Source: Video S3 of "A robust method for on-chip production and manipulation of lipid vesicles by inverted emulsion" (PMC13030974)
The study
The authors make cell-sized lipid vesicles in one well of a two-well glass-bottom slide, add molecules through the second, connected well so that they reach the vesicles by diffusion, and image the vesicles in place. There are no living cells.

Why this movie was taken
It tests adding a membrane pore protein on the chip. Vesicles of DOPC, DHPC and cholesterol (60:20:20) were loaded with the fluorescent dye calcein (10 µM), and alpha-hemolysin (1 µg/mL) was added through the second well. Single-panel confocal cross-sections; magenta appears to be calcein and cyan the membrane dye (probably DiD), although the paper does not state the colours for this movie. One frame every 5 min; the printed clock, read as hours:minutes, runs from 00:00 to 02:45. Whether 00:00 is the moment of protein addition is not stated. Scale bar 10 µm.

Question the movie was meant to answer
After the protein is added, does the calcein signal inside the vesicles change over time, and what happens to the vesicles themselves?

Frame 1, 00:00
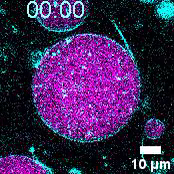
The system is a set of cell-sized lipid vesicles, each a closed membrane of DOPC, DHPC and cholesterol around a calcein solution. The intact bilayer should hold back calcein, a charged, water-soluble dye. The experiment challenges that barrier with alpha-hemolysin, a *Staphylococcus aureus* toxin. In other work, its soluble monomers bind phosphocholine membranes, assemble into heptamers and insert a β-barrel about 1.4 nm wide at its narrowest, enough for calcein (about 0.6 kDa) to pass. Working pores should let calcein run down its gradient while the membrane stays closed, whereas rupture should empty a vesicle abruptly. At 10 µM calcein is far below self-quenching, so escape should read as dimming, though bleaching would too.

At this point the barrier holds: calcein fills the central vesicle, roughly 50 µm across, and stays near background outside. Its membrane dye traces a continuous, nearly circular rim, with no visible breach. Neighbours also hold calcein, including a dimmer vesicle about 10 µm wide, whose higher surface-to-volume ratio would empty it faster at equal pore density. Membrane-rich clumps and a thin strand beside the large vesicle are probably excess lipid from production. Pores are too small to see, and the toxin may or may not have arrived yet.

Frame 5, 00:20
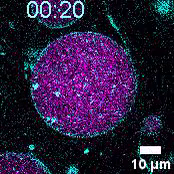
The central vesicle has begun to lose calcein signal while its membrane stays closed, the pattern expected if small pores are opening rather than the bilayer rupturing. Its lumen brightens slightly to 00:05 and holds until 00:10, then dims by 00:15 and has lost about 40% of its peak by 00:20. The loss is even across the interior: free calcein would mix across 50 µm within seconds, so slow passage through the membrane would set the pace. The rim stays round and nearly unchanged in diameter, arguing against bursting or collapse. No rise outside is visible, though escaping dye would be diluted.

The vesicle below changes sooner and further. It starts almost as bright as the central one, dims from the first five minutes without a lag, and has lost about two thirds of its signal by 00:20. The small neighbour and the vesicle above lose about a third. The membrane dye in the rim, strand and lipid clumps weakens over the same period, so focus drift probably explains part of the dimming in every vesicle. The central vesicle's lag could reflect toxin diffusing in from the other well and assembling, but that is a guess, and its neighbours do not share it. Leakage is plausible but not yet established.

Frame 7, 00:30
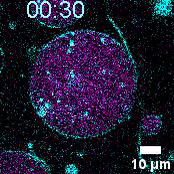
The central vesicle keeps losing calcein while its bilayer stays closed, which strengthens the case for leakage through small pores. Its lumen dims at 00:25 and again by 00:30, to about a third of its peak, still evenly and with no abrupt emptying. Meanwhile the membrane dye in the strand and the lipid clumps regains some brightness and that in its rim hardly changes, so focus drift no longer readily explains the loss. The vesicle remains round and about 50 µm across, with no sign of collapse. The vesicle below stays dim despite the brighter clumps, so it has probably leaked too.

The small neighbour does not dim further, and its edge sharpens again, so its apparent loss at 00:20 was probably largely a focus effect. Holding its calcein runs against uniform bleaching, and against the faster emptying expected at equal pore density; it may carry few or no pores.

More membrane-rich specks now lie within the central vesicle's outline, some clustered near its rim. They change position between frames, so they are probably lipid aggregates or tiny vesicles drifting through the section. Specks were already there at 00:00, and vesicles in other movies of this study contain similar ones, so toxin-driven membrane remodelling is not needed to explain them.

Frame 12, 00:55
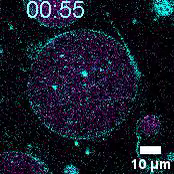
The central vesicle continues to leak calcein through a membrane that stays closed. Its lumen dims gradually and evenly at each step from 00:30 to 00:55, to about 15% of its peak. The rim remains round and widens only slightly, from about 51 to 52 µm, which could be mild swelling or a section nearer the equator. This slow decline, without a sudden drop, fits many small pores working in parallel, though the pores themselves are not visible. As a rough guess, emptying this volume over tens of minutes would need about 0.1–1 open α-hemolysin pore per square micrometre.

The small neighbour provides an internal control: it began dimmer but now holds clearly more calcein signal than the central vesicle. The vesicle above also holds steady, while the one below, which dimmed first, is now about as empty as the central one. Bleaching or focus drift should not separate them this way, so leakage is now the best explanation. The retaining vesicles probably carry few working pores, or have extra bilayers that the toxin has not crossed.

The membrane-rich specks keep moving and regrouping, consistent with drifting lipid aggregates or small vesicles.

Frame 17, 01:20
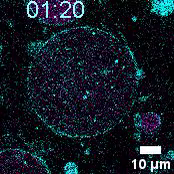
The central vesicle has now lost most of its calcein, yet its membrane outlasts the contents. Its lumen fades a little further through 01:20, evenly and without a sudden drop, to about 5% of its peak, only slightly above the outside. As the inside approaches the diluted outside concentration, the gradient driving efflux should shrink, so passive leakage should slow towards equilibrium. The rim stays closed and round, now about 52 µm across against 50.5 µm early on. In other work, α-hemolysin pores kill cells partly because trapped macromolecules draw in water; this vesicle probably holds mainly small solutes that can cross the pores, so any swelling should be small. The slight widening could be such swelling, or the section moving nearer the equator.

The small neighbour and the vesicle above still hold calcein, while the one below keeps fading and is nearly empty as well, so leakage remains vesicle-specific.

A membrane-rich body 3–4 µm wide appears inside the rim at 01:10, blurs at 01:15 and is gone by 01:20, probably drifting through the section. The strand beside the small vesicle becomes a loose clump, perhaps by retracting or leaving focus.

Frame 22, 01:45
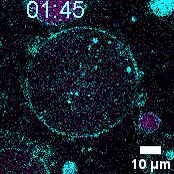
The central vesicle is now near the end of its leak. Calcein in its lumen falls only slightly from 01:20 to 01:45, close to the noise and barely above the outside, as expected when little gradient remains to drive efflux. Over the same interval the small neighbour and the vesicle above become brighter, as does the membrane dye in the central rim and the lipid clumps. A shared rise like this is probably focus or depth rather than dye uptake. It makes the continued dimness of the central vesicle and the one below stronger evidence of real calcein loss, and bleaching cannot explain it.

The emptied membrane keeps its round shape, about 52 µm across. Its rim looks patchy or doubled in places, probably from attached lipid or slight movement, with no lasting breach. Membrane-rich specks are rearranged in every frame but keep appearing inside the rim. Micrometre-sized particles can diffuse some 20 µm in five minutes, so Brownian motion suffices. If they are enclosed, their retention while calcein escapes fits nanometre-scale pores.

A membrane-rich haze thickens outside the vesicle below, probably a lipid body drifting into the section. It makes the upper edge look irregular by 01:45, but at 01:35 and 01:40 the rim is still a smooth arc beneath it, so the vesicle need not have deformed.

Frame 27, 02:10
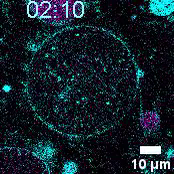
The central vesicle has essentially finished leaking. Its faint lumen signal creeps down only marginally from 01:45 to 02:10, to within a few per cent of its peak above the outside, as expected once calcein is nearly equal across the membrane and exchange through open pores gives little net flow. This near-plateau cannot tell whether the pores remain open. The emptied membrane still holds its round outline, about 52–53 µm across; its weak stretch beside the attached lipid varies between frames without becoming a lasting gap.

The vesicle below is almost empty and changes little over this interval; it is a second leaker, already nearly drained before 01:45. The lipid body beside it has become a dense patch about 11 µm wide, while the vesicle's own rim can still be followed as a smooth arc. The body probably settled into the section, as nothing is seen leaving the vesicle.

The vesicle above and the small neighbour keep their calcein, with no dimming since 01:45, although the small vesicle's membrane edge looks blurrier. A thin membrane strand again links it to lipid on the central rim, probably a tether moving in and out of focus.

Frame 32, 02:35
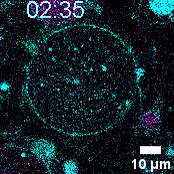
The central vesicle stays at its endpoint: its calcein is essentially gone, and its membrane remains closed. Lumen signal barely changes from 02:10 to 02:35, while the rim stays round and steady at about 52–53 µm across. For over an hour after losing most of its dye, the vesicle has neither collapsed nor widened by more than about 1%, so whatever permeabilised the membrane did not destroy it. The rim on the side away from the small neighbour is faint and looks doubled by 02:35, probably from adhering lipid or movement during the scan, since similar patches have come and gone before.

The small neighbour still holds calcein, with no net dimming by 02:35 although its boundary is less sharp. The vesicle above brightens at 02:15 and 02:20, to about its level at the start of the movie, then returns by 02:35 to the level it had for much of the movie. A closed vesicle should not gain dye from a nearly dye-free outside, so this is probably a shift through the section rather than uptake followed by leakage. The vesicle below remains nearly empty. Membrane-rich specks keep rearranging within the central vesicle's outline, as expected for freely diffusing particles.

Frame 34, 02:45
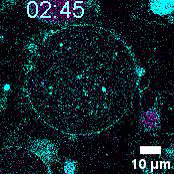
The central vesicle ends the movie as a closed, calcein-depleted shell, with no further change in its contents from 02:35 to 02:45. Its membrane is still round and about 52–53 µm across. Beside the attached lipid, the rim is easier to follow at 02:40 and patchy again at 02:45, so the doubling at 02:35 was not lasting damage. The specks inside have rearranged once more, as drifting particles would.

The small neighbour and the vesicle above still hold calcein, with no clear change over these ten minutes.

Over the whole movie, the central vesicle and the one below both lost their calcein gradually and kept their membranes. The lower one dimmed first and the two were about equally depleted by 00:55, while the others stayed filled. The central vesicle also widened by about 4%, either slight swelling or a section nearer its equator. That pattern fits α-hemolysin pores forming unevenly among vesicles. However, the pores themselves are never seen, and without a toxin-free control in this movie, spontaneous leakage through lipid defects cannot be excluded.

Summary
Each vesicle is a closed lipid bilayer that traps calcein, a charged dye too polar to cross intact membrane readily. In other work, alpha-hemolysin assembles heptameric pores, and adding it outside calcein-filled giant vesicles drained the dye by diffusion [PMC11427347]; working pores need not break the vesicle. The central vesicle held its calcein until about 00:10, then lost it gradually and evenly, to about half by 00:23, a third by 00:30 and 5% by 01:20. Signal then levelled off near the outside level, as expected once the gradient was spent. Its membrane stayed round and closed to 02:45, with no burst or collapse. It widened from about 50.5 to 52.5 µm, mostly while the dye was leaving; this could be slight swelling or the section moving nearer the equator. The vesicle below dimmed sooner, reaching half by about 00:15, matched the central one by 00:55 and was nearly empty by 01:20. The vesicle above and the small neighbour dimmed by about a third early on, together with the membrane dye, later brightened again, and still held calcein at the end. This pattern fits many small pores acting in some vesicles, with few or none in others, although the pores themselves were never seen.

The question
Yes, calcein falls, but not in every vesicle. The 00:00, 00:30 and 01:20 frames show the central vesicle and the one below emptying, and 02:10 and 02:45 show their membranes persisting afterwards. Focus drift probably adds to the early dimming everywhere, but the neighbours that hold and later regain signal argue against drift or uniform bleaching as the cause of the lasting loss. The movie therefore clearly shows gradual, vesicle-specific calcein loss without rupture. It only partly answers whether alpha-hemolysin caused it: addition time is not stated, no toxin-free vesicles are shown, and leakage through lipid defects remains possible, particularly as DHPC is a short-chain, detergent-like lipid.

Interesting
1. Leakage differs between neighbours, and the smallest vesicle retains dye although its surface-to-volume ratio favours faster emptying. Pore number, extra bilayers or composition may differ. The difference is clear, its cause unknown. Labelled toxin, lamellarity measurements and many vesicles of different sizes would test it.

2. The central vesicle's dimming starts after about ten minutes, but the vesicle below dims from the first frames. In another movie of this study, a label builds up on a vesicle's membrane between about 00:11 and 00:14 on its own clock, so delivery could set such a lag. A lag in one vesicle only points instead to vesicle differences or focus. I am unsure, because time zero is undefined. Sending an inert, toxin-sized tracer from the second well, varying the toxin dose and imaging faster would separate delivery from assembly.

3. Mobile membrane-rich specks remain within the emptied vesicle's outline, suggesting the openings pass calcein but not larger particles. Confidence is low to moderate, because individual specks cannot be tracked at five-minute intervals. Specks were present from 00:00 and appear inside vesicles in the study's other movies, so they are probably left from production. Co-loading calcein with differently sized dextrans would test size selectivity, and z-stacks would show whether the specks are enclosed.

